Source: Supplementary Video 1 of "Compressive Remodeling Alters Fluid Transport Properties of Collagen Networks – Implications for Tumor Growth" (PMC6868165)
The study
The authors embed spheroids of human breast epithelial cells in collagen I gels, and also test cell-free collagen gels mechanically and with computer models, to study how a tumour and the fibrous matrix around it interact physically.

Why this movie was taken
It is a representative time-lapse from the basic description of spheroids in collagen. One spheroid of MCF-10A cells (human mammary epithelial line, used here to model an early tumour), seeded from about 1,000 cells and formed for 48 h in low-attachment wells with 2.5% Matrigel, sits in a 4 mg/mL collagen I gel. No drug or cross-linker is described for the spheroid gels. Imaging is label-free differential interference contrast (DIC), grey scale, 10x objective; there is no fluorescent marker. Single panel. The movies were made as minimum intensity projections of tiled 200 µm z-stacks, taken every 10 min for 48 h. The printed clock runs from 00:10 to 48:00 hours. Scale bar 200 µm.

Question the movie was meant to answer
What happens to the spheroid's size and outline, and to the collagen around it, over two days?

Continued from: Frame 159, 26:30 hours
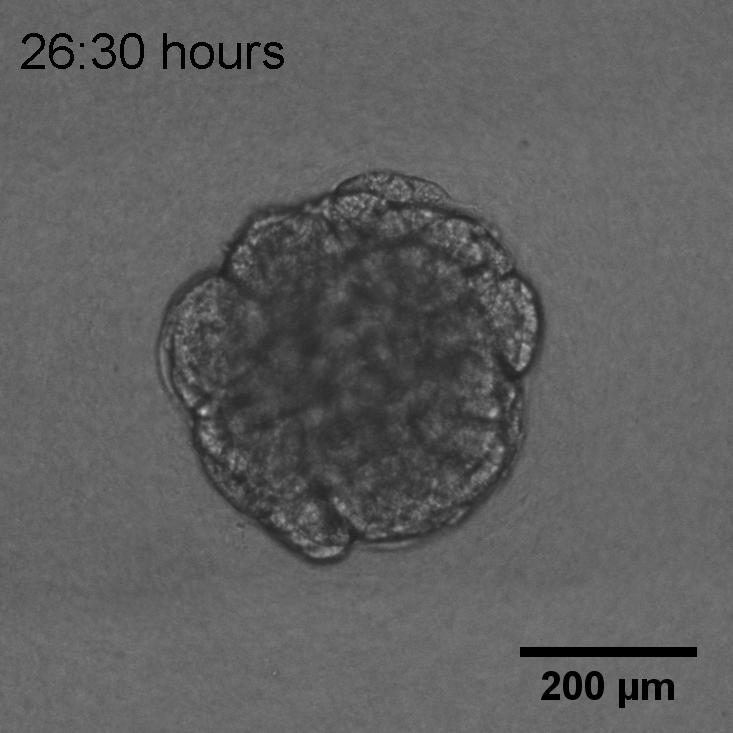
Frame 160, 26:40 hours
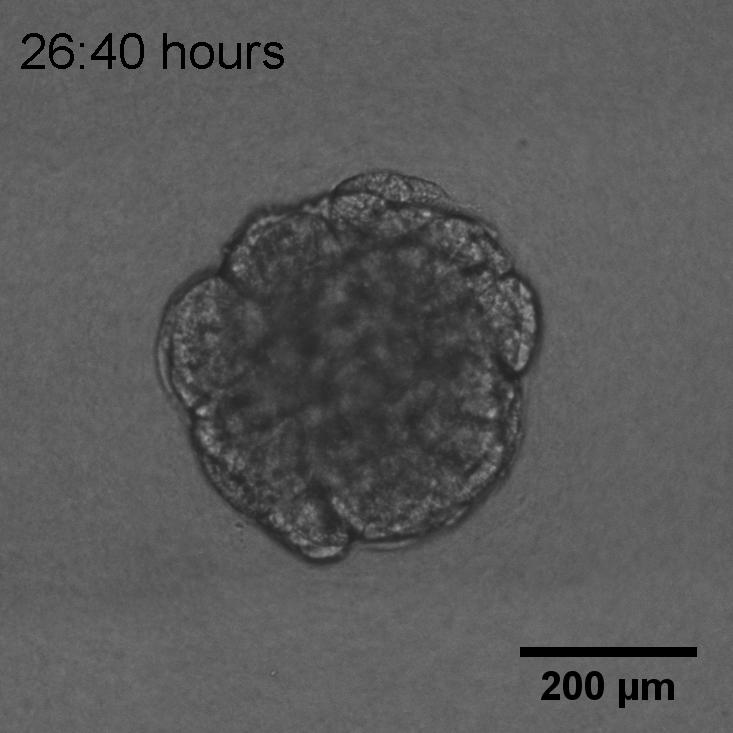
The spheroid stays in near mechanical balance with its gel over these ten minutes. The main body, both side lobes and the stub-derived lobe hold their outlines to within a few micrometres, the clefts between them stay open, and no cell enters the collagen. Growth of a few percent over several hours would be invisible on this timescale.

The two pole bodies keep their low profile against the main mass, but a boundary between them is still readable, so they probably remain separate cells or small groups; the tighter adhesion I suggested earlier is not established. The knob near the pole does not re-form.

Inside, the fine grain shifts and a dark cleft-like band toward the flank below the dome softens, while the larger dark regions and pale, cell-sized patches stay in place. This fits local jostling or a slight focus change rather than neighbour exchange. The collagen still shows no radial tracks, so organised pulling remains undetected.

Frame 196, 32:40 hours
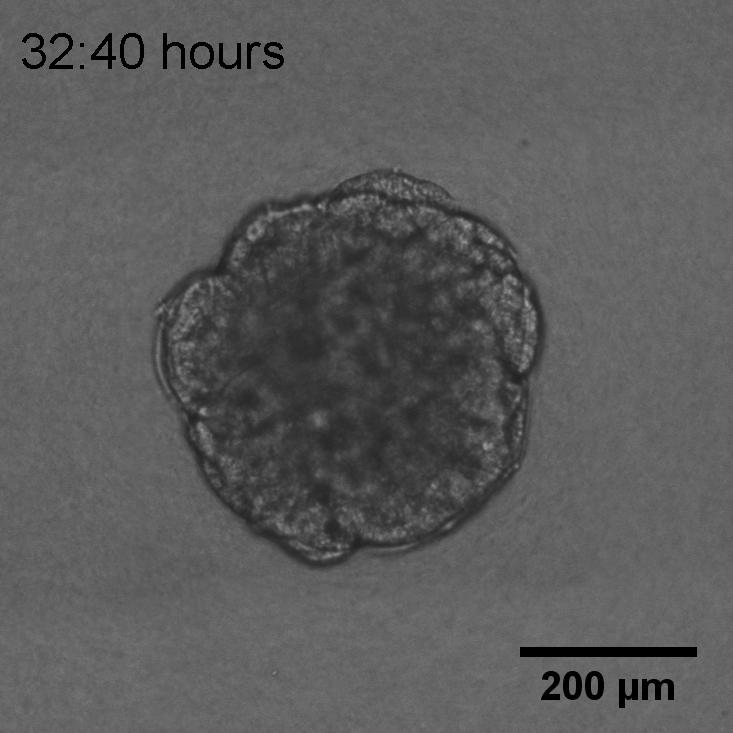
The spheroid now grows mainly by filling in between its lobes, so its outline becomes rounder. The span across the two side lobes barely changes, while the body below them widens by roughly 3–4%, most clearly below the flank dome. Cells above the dome also push out until it is nearly flush, and the stub-derived lobe's deep cleft shrinks to a shallow notch. Proliferation with local rearrangement probably drives this, adhesion and cortical tension favouring less exposed surface. This revises my earlier view that growth was not rounding the spheroid, although the notch above the opposite lobe persists.

The main mass rises beneath the pole bodies, which flatten into a thin granular cap and lose their clear mutual boundary, probably by spreading.

From about 29:40 a tiny jagged projection forms on the opposite lobe, perhaps an early protrusion, bleb or fragment; it extends only micrometres. A bright, cell-sized spot persists deep inside, possibly a rounded cell or small gap. The collagen still shows no radial tracks.

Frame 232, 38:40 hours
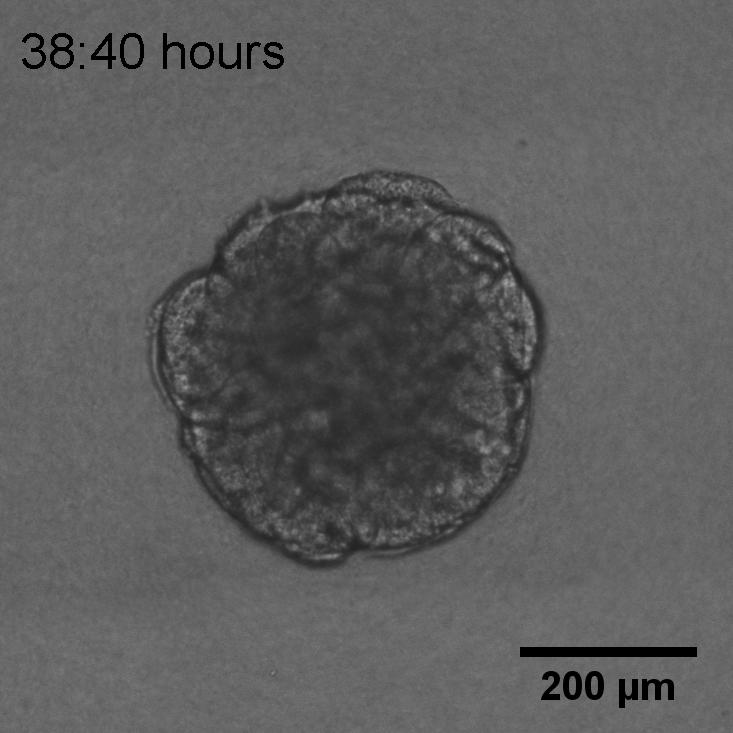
The spheroid keeps expanding at a slow, nearly steady pace while its cells stay active. Over six hours its projected area rises by about 3%, only slightly less than in the six hours before. The span across the side lobes gains just 1% and the pole-to-stub axis almost nothing, but the body below the lobes widens by nearly 3%, mostly on the flank below the dome. Growth is therefore going into the shallower parts of the outline. Proliferation probably supplies it; fewer divisions, cell loss, packing or gel resistance could each explain why it is slower than on the first day, and the movie cannot separate them.

The surface remodels locally. The jagged projection on the opposite lobe shrinks to a low, blunt bump late in the interval, which fits a bleb or a short-lived protrusion and argues against invasion. On the rim between that lobe and the pole, a short knob stands up from about 35:00, vanishes by 36:00 and returns at the same spot by 37:00. It reaches only about 10 µm, as a bleb or brief protrusion might. Beside the dome, a crease between cell groups sharpens, so its boundaries are not simply smoothing away.

The deep bright spot persists but broadens, favouring a real structure, such as a cell or gap, over focus flicker. The pole cap persists, and the collagen still shows no radial tracks.

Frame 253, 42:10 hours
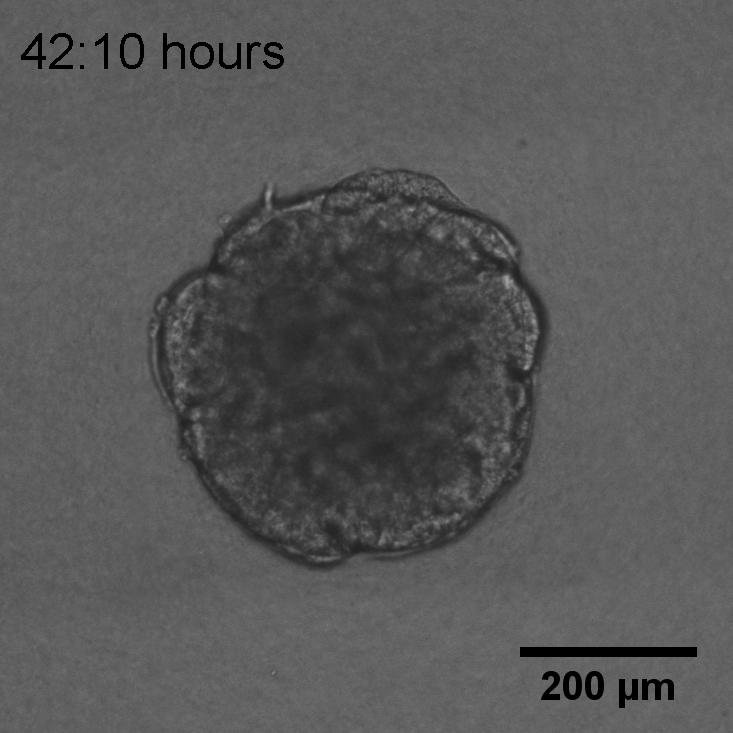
The spheroid keeps its slow growth, its projected area rising by about 1.5%, while cells at its rim extend a longer, steadier protrusion than any before. On the rim between the pole and the lobe opposite the flank dome, at the spot where a short knob came and went, an upright stub returns at 39:00. It lengthens to roughly 20–25 µm by about 41:00 and persists through 42:10. Repeated outgrowth from one site, ending in a slender shape held for over an hour, fits an actin-based protrusion gripping collagen better than a bleb, a retraction fibre or a stuck fragment. No cell body follows the spike, so this is not yet invasion.

Small rounded beads stand out at the rim nearby and on the opposite lobe, perhaps blebs or shed fragments. Cells above the dome push out slightly to a sharper corner, while the notch below the dome stays.

The deep bright spot fades gradually, so it was not a lasting structure; a gap may have closed or a cell moved in depth. The collagen still shows no radial tracks, even around the spike.

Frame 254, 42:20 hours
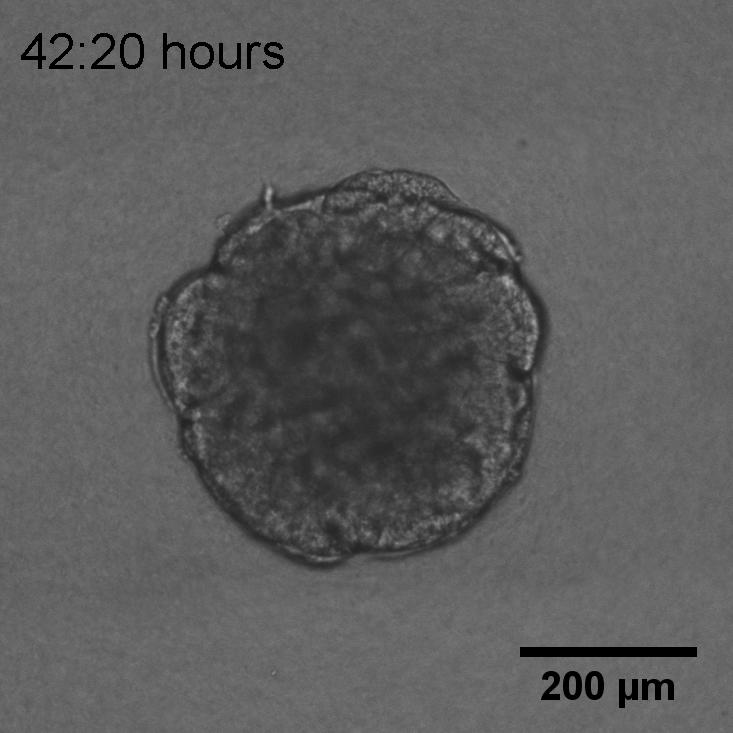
The spheroid stays in near mechanical balance with its gel over these ten minutes. The main body, both side lobes and the stub-derived lobe hold their outlines to within a few micrometres, their notches stay open, and no cell enters the collagen. The recent growth of about 1% over several hours would be undetectable here.

The spike on the rim near the pole stays anchored at the same site and neither lengthens nor draws a cell body after it. Its shaft looks slightly more knobbly, which could be a protrusion remodelling its membrane, but a beaded retraction fibre or attached fragment would look similar. It is still not invasion.

The granular pole cap keeps its shape, with a somewhat clearer crease at its base. Grain and rounded patches inside also sharpen while the larger dark regions stay put, so a slight focus difference is as likely as cell jostling. The collagen shows no radial tracks, even beside the spike, so any pull it exerts is too weak or local to see.

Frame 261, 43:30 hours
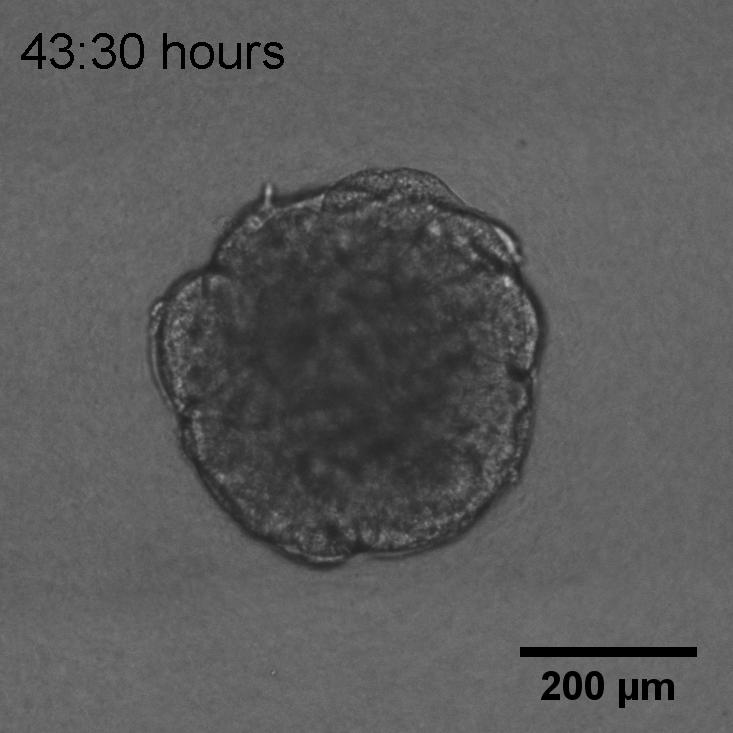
The spheroid keeps its size over these 70 minutes while its surface cells tidy and repartition the rim. The main outline and its notches hold to within a few micrometres, so cohesion and gel resistance still look nearly balanced.

In the lobe opposite the flank dome, a short dark crease runs inward from near its upper notch, sharpening gradually from about 42:40 beside a pale, curved cell edge. Cells there are probably rearranging along a boundary or fold, though a slow focus shift could contribute. On this lobe's outer face, the separate beads merge into one small angular bump, and the bead cluster near the spike fades. Such turnover fits blebs being resorbed or fragments dispersing better than invasion.

The spike stays anchored at about the same length, but its shaft looks smoother, so the knobbly look was not progressive beading. Still no cell body follows it, and the collagen shows no radial tracks.

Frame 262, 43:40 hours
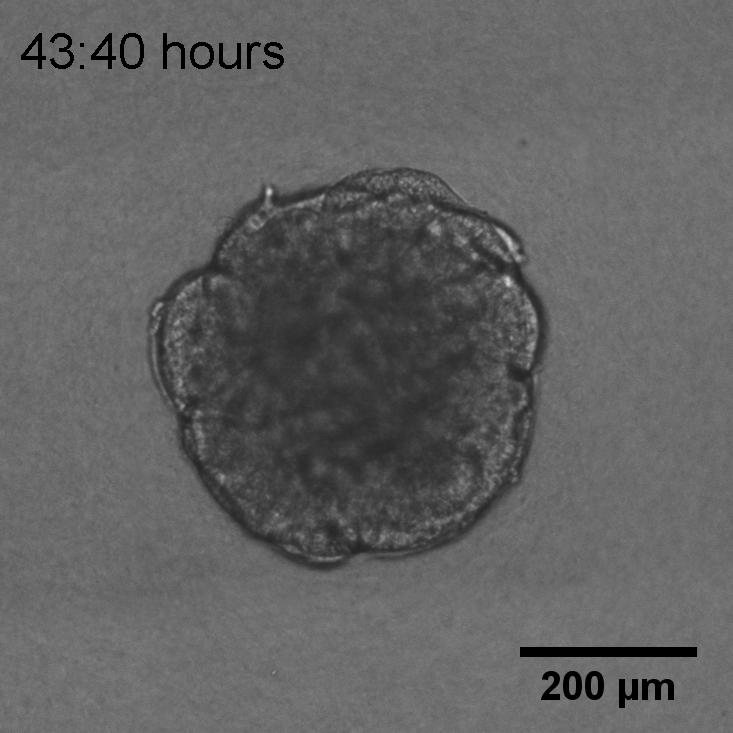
The spheroid stays in near mechanical balance with its gel over these ten minutes: the main body, both side lobes and the stub-derived lobe hold their outlines to within a few micrometres, and the notches between them stay open. Any growth at the recent rate of about 1% over several hours would be too small to see.

In the lobe opposite the flank dome, the dark crease keeps its place and length. This supports a real boundary or fold between cell groups, though ten minutes cannot exclude a focus effect. The small angular bump on that lobe and the spike near the pole also persist without lengthening, and no cell body enters the collagen.

Deep inside, pale, blotchy patches change contrast while the larger dark regions stay put, which fits local jostling or a slight focus difference rather than neighbour exchange. The collagen shows no radial tracks, so organised pulling remains undetected.

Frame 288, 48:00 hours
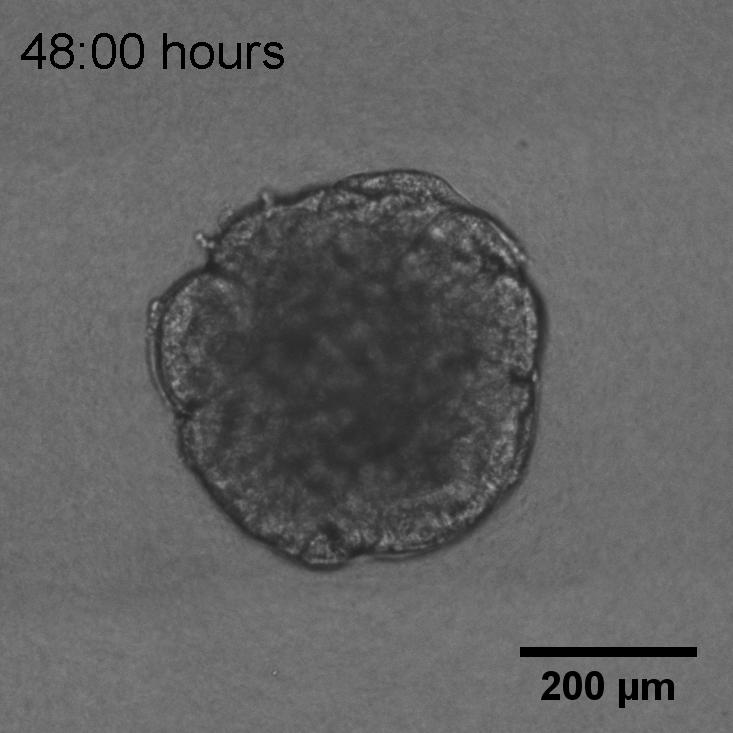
The spheroid ends the movie as a cohesive, lobed tissue that is still growing slowly. Its projected area rises by about 2% over these last four hours, the same pace as since about 30 h, although its span across the side lobes stays near 435 µm. That span was about 360 µm at embedding, and the projected area is now roughly 1.6 times its starting value.

The rim keeps remodelling. The spike near the pole shortens from about 44:00 and is gone by 45:00, then a short stub returns at the same spot from 45:30. Such cycling fits a cell that extends, withdraws and re-extends a process, without leading a cell out. From about 45:20 a bright bead appears farther along the rim, beside the notch above the opposite lobe, and by the end it is a small forked projection. Its branching would suit a probing protrusion, though an attached fragment could look similar. Neither becomes invasion.

Cells above the dome flatten their sharp corner, while a curved boundary behind them clarifies, as if a cell group is rounding up under cortical tension. The opposite lobe gains a similar rounded inner border, though focus may contribute. The pole cap thins further.

The collagen never shows radial tracks, so organised pulling is not evident. The gel's fine texture has also not been pushed aside: it stays in place to within about 2 µm while the rim advances over it. The visible texture therefore probably lies at other depths in the projection, and compaction beside the spheroid could escape view.

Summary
MCF-10A cells form a cohesive epithelial ball. In such tissues, cadherin junctions and actomyosin tension are known to hold cells together, integrins grip collagen, and proliferation or swelling pushes outward.

Here outward expansion wins, and the spheroid stays cohesive. It starts as a ragged aggregate (00:10). In the first hours it widens and its loose peripheral cells round up. By 10:20 its surface has reorganised into broader lobes. A multicellular lobe opposite the flank dome bulges quickly before 13:20, then slows. By 25:20 the outline is broadly rounded but notched, and afterwards growth mainly fills in between lobes. Area grows at about 1.5–2% per hour until 16 h, slows gradually, and holds near 0.5% per hour from about 30 h to the end. Surface cells probe the gel. A hair-thin, branching process grows beside the stub from 19:00 and breaks into beads by 21:40. A spike near the pole lengthens from 39:00, is gone by 45:00 and returns as a stub. A forked projection forms after 45:20. No cell leaves the spheroid. Proliferation is the likely main source of later growth, but no division is resolved.

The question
The movie answers partly: clearly for size and outline, weakly for collagen. Measured across both side lobes, the spheroid widens from about 360 to 435 µm. Projected area rises roughly 1.6-fold, about three quarters of it before 25:20; if depth grew alike, volume about doubled. The irregular outline (00:10) becomes rounder and smoother but keeps its notches (48:00), without invasion. Growth of this size is not universal: another study found no significant area change in MCF-10A spheroids in collagen between days 0 and 3 (PMC9984376).

The authors' caption says growth compresses the surrounding collagen. That is physically expected, since the gel must make room or be degraded, but this movie does not show it directly. Radial tracks never appear. The gel's visible texture does not move outward by more than about 2 µm, even near the advancing rim; it is overrun, so it probably lies at other depths in the projection. Faint rings around the spheroid are there from the start and do not change, so they are probably optical fringes. One arc beside the opposite lobe appears from about 07:30 and moves outward with it. It may be compressed collagen or, given its closed shape, the lobe's surface at another depth.

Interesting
1. Notches beside the flank dome and opposite lobe persist to 48:00 while others fill. Cell groups may keep tense or matrix-lined boundaries, or collagen may be trapped in the clefts. The persistence is clear, the cause unknown. Test: live actin and E-cadherin reporters with collagen reflection imaging, plus myosin inhibition.

2. Small projections recur on the rim between the pole and the opposite lobe (19:00, 25:20, 35:00, 41:00, 48:00). The later spike grows and withdraws repeatedly from one spot. This sector may have weaker basement membrane or a local collagen feature. The recurrence is clear in this spheroid; a similar process beside the stub shows it is not the only site, and their identity as protrusions is likely but unproven. Test: membrane and actin reporters, laminin staining, and repeats across spheroids.

3. Growth slows about fourfold over the first 30 h, then stays steady rather than stopping. Relaxing early swelling, gel resistance, crowding, nutrient limits or cell loss could cause the slowing. In agarose, growth-induced compression suppresses division and triggers apoptosis in tumour spheroids (PMC2645686). The slowing is clear in projection, but growth in depth is unseen. Test: volume imaging, EdU and cleaved-caspase staining, softer gels, and bead tracking of matrix strain.

